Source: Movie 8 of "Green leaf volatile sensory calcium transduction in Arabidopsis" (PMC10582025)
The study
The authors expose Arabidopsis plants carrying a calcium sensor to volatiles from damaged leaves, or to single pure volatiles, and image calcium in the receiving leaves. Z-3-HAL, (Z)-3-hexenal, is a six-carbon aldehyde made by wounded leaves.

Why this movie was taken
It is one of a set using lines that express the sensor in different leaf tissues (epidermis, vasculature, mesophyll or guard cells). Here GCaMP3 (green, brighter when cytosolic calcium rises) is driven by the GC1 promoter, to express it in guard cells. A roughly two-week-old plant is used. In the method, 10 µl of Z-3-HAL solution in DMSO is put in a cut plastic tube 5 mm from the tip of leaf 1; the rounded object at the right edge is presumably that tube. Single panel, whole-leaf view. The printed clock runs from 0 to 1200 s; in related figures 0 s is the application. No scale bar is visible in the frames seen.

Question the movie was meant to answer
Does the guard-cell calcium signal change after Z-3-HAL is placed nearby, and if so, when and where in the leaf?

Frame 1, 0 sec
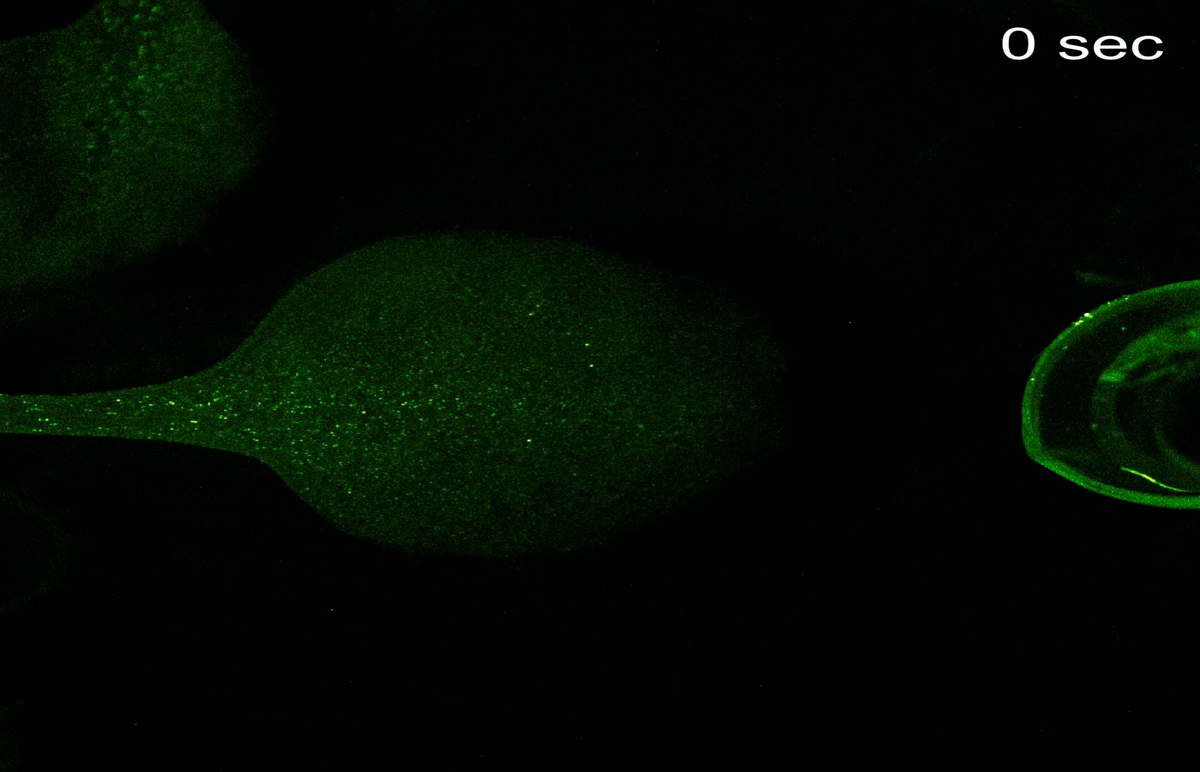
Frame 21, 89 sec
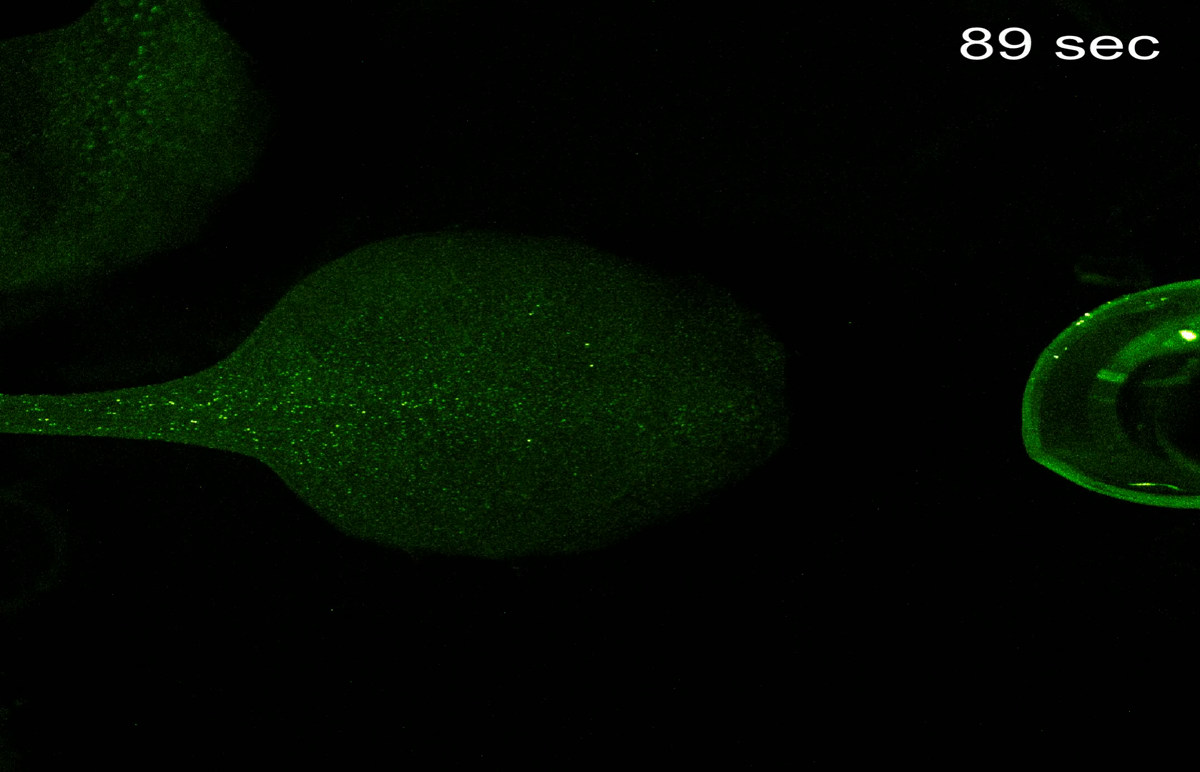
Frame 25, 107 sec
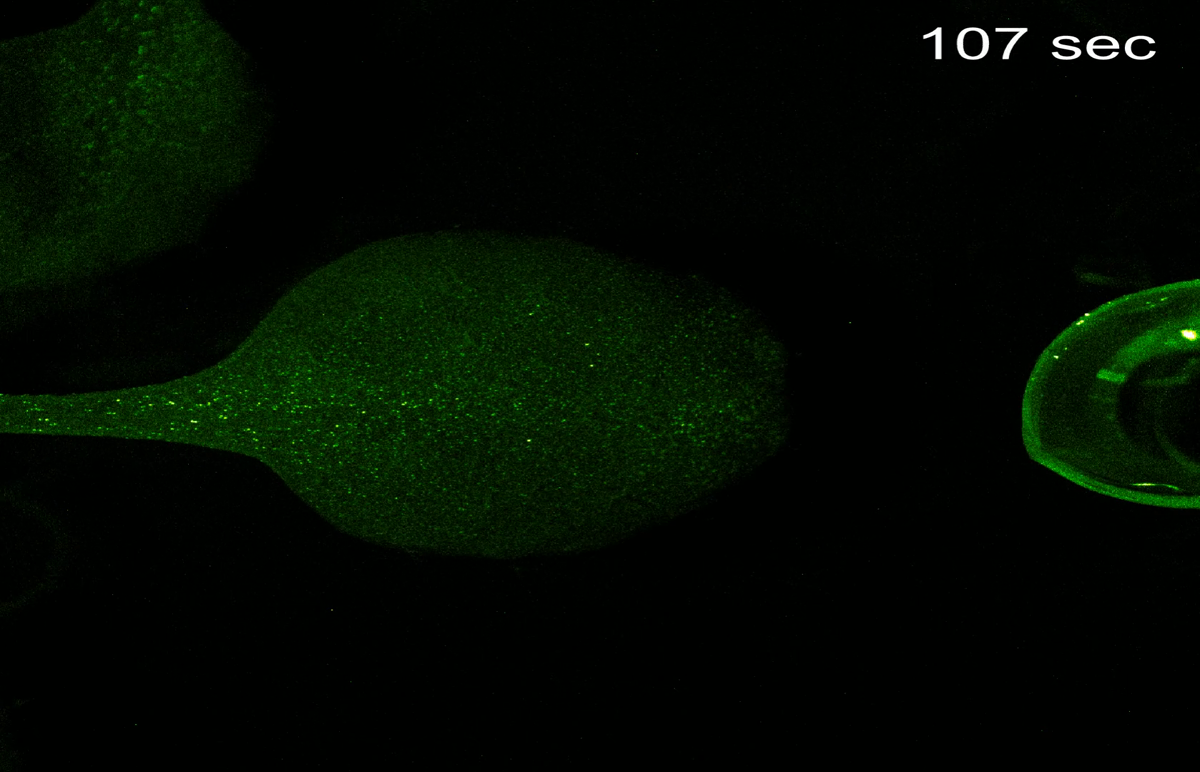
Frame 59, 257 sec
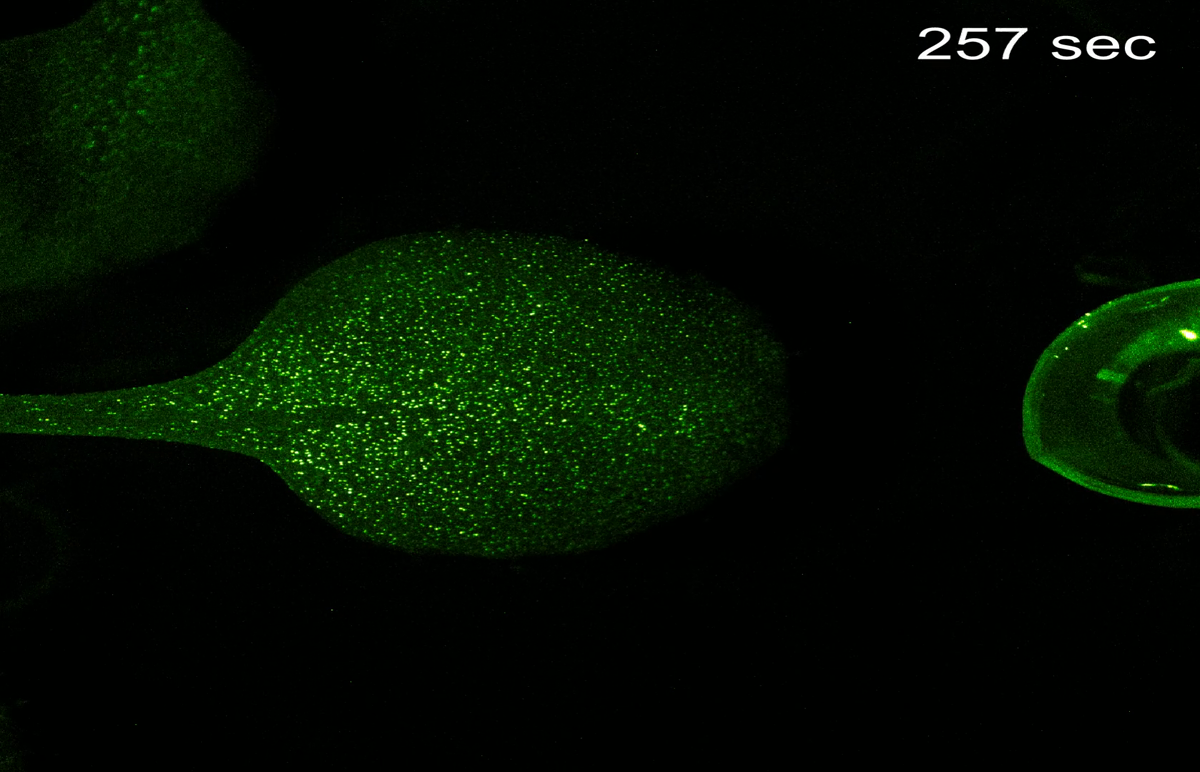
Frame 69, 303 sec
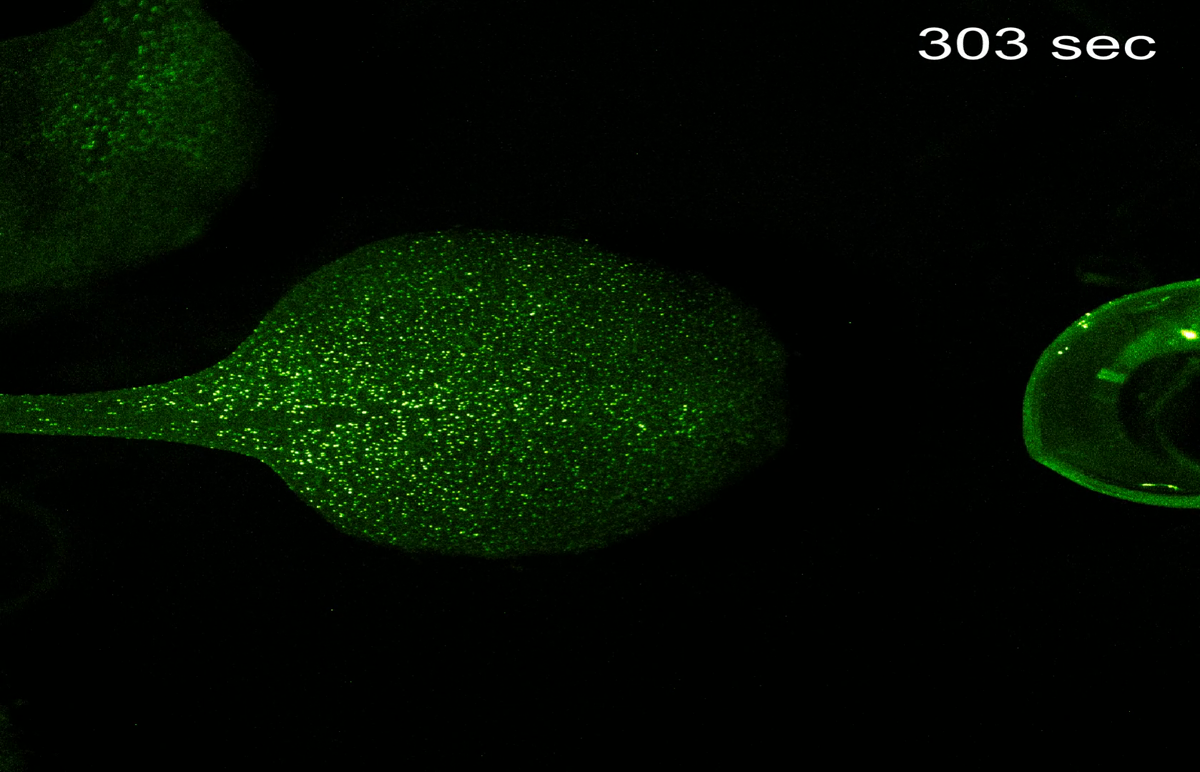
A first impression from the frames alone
Guard-cell calcium rises stoma by stoma from tip to base after about a minute. This is the direct answer to the movie's question. GCaMP3 points appear first at the tip (faint at 48 to 57 s, distinct by 75 to 89 s). By 257 s they cover almost the whole blade, while the leaf outline stays nearly fixed and the petiole and neighbouring leaf lag. Mature guard cells are known to be largely cut off from their neighbours symplastically, so near-complete recruitment suggests that most pairs sense the volatile themselves or receive an apoplastic signal. That last step is inference.

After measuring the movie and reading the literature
Leaf pores light up tip-first near hexenal
In one leaf with a wound-released volatile placed near its tip, calcium rose in about nine in ten of the leaf-pore cells visible beforehand, first at the tip after about a minute and at the blade base roughly two minutes later, as the source paper already reports in outline.

First, what could not be tested: no control movie, calcium-insensitive sensor or side-placed tube exists for this line, so the movie shows an order of events, not their cause.

Guard cells in this one leaf do respond, from tip to base. Of 1329 bright puncta in the blade, 1230 gave a usable rise, and half-rise time tracks distance from the tube (rho 0.76; shuffles never exceed 0.08). Median half-rise is 105 s at the tip and 242 s at the blade base; the extreme tip first leaves baseline at 62 s. Of puncta visible before any response, 87-91% brightened and 3-5% fell, against under 1% rising in a baseline test. Lamp or handling steps occur, but they are simultaneous across the field, and drift is below a pixel. The observation stands.

The likeliest cause, by inference, is airborne dose. A neighbouring leaf responds too (254 of 257 puncta), whereas in the paper a leaf shielded from vapour stayed flat in six of six plants. Weaker sources act more slowly, DMSO does nothing on average, and closing stomata reduces the response; all these used 35S plants. Mature guard cells usually lack plasmodesmata to neighbours.

Several measurements complicate this. Petiole and neighbouring leaf respond 66-77 s later than the blade's distance line predicts, with only weak order inside the neighbour (rho 0.17), and upper-margin stomata lag lower ones at all four positions. The front, roughly 0.04 mm/s (scale inferred), is much slower than vapour should diffuse, so build-up to a threshold, or a relay, must set the pace. Close stomata share early or late onset, and mesophyll has a similar front in Movie 9. Independent sensing by each pair is therefore not shown, and distance from source cannot be separated from position along the leaf.

The result is in the source paper. Fig. 6a appears to show this leaf with arrowheads from tip to base, Fig. 6e plots three regions in eight plants, and Fig. 7 and Movie 12 resolve single pairs, 11 of 11 measured rising. The authors' model is the same. Only the per-stoma map, recruited fraction and front speed are additions.

One caution: Fig. 6g puts guard-cell onset near 20 s. Here puncta start at 62 s, while a raw tip box jumps 25% within 12 s alongside the tube. Such a step could bias a 2-SD onset; whether it occurs in other replicates is unknown.

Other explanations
1. Tissue relay (mesophyll, vein or apoplastic) driving guard cells along the blade: about 20%. For: Movie 9 mesophyll front has similar timing (20% rise 102 to 178 s, one plant), residual onsets are locally shared, petiole and neighbour fall off the blade's line, and surface potential precedes calcium. Against: a separate leaf responds; guard cells are at least as early as mesophyll in Figs 6g (N = 8 vs 6) and 7h (N = 5 each), though the two are not statistically different; Supp. Fig. 6 shows guard cells bright at 70 s, mesophyll by 140 s.
2. Guard-cell-to-guard-cell symplastic spread: under 3%. Mature guard cells usually lack functional plasmodesmata to neighbours in most seed plants (PMC9917297; it lists exceptions).
3. Illumination, focus or drift artefact: under 3%. Steps are field-wide and simultaneous; drift is sub-pixel.
4. Autofluorescence or pH effect on GCaMP: about 5% for the early punctate rise. It peaks and declines, and La3+ and EGTA block the 35S response (Supp. Fig. 3); no calcium-insensitive GC1 line was shown. The diffuse rise after about 500 s is much less clearly guard-cell calcium.
5. DMSO vapour: under 3% (Fig. 3f, 35S line only). Rivals may combine with the main explanation, so figures are not exclusive.

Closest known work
Nearest: PMC10582025 (source, opened): same movie, same tip-first guard-cell rise, same claim. Left as new: only the per-stoma map, recruited fraction and pGC1 front speed, from one leaf. PMC2323621 (opened): GC1 promoter with YC3.60 calcium imaging in intact plants; no volatile, no leaf-wide front; notes some leaf epidermal expression in some plants. PMC9917297 (opened): mature guard cells usually not connected by functional plasmodesmata; supports the premise, no volatile data. PMC11714746 (opened by word search only, no match for calcium or hexenal; opening seen in listing): stomata as gatekeepers of green-leaf-volatile uptake in maize. PMC10794947 (listing only): (Z)-3-hexenyl butyrate closes stomata; different compound and readout.

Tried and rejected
Field-wide light changes as cause: rejected, graded order survives local background subtraction. Selection of responders: rejected by baseline-only detection. Chance order: rejected by shuffling. Distance-squared versus linear law: not distinguishable (R2 0.58 vs 0.59). Radial versus axial front: not separable. One distance law for blade, petiole and neighbour: came out against. I first thought there was no margin trend; the split test shows the upper margin is consistently later. Signal between puncta leading the puncta: it lags by 5-26 s, though blur could explain the lag. My first petiole box was misplaced, redone in a check, with tube-centre y corrected.

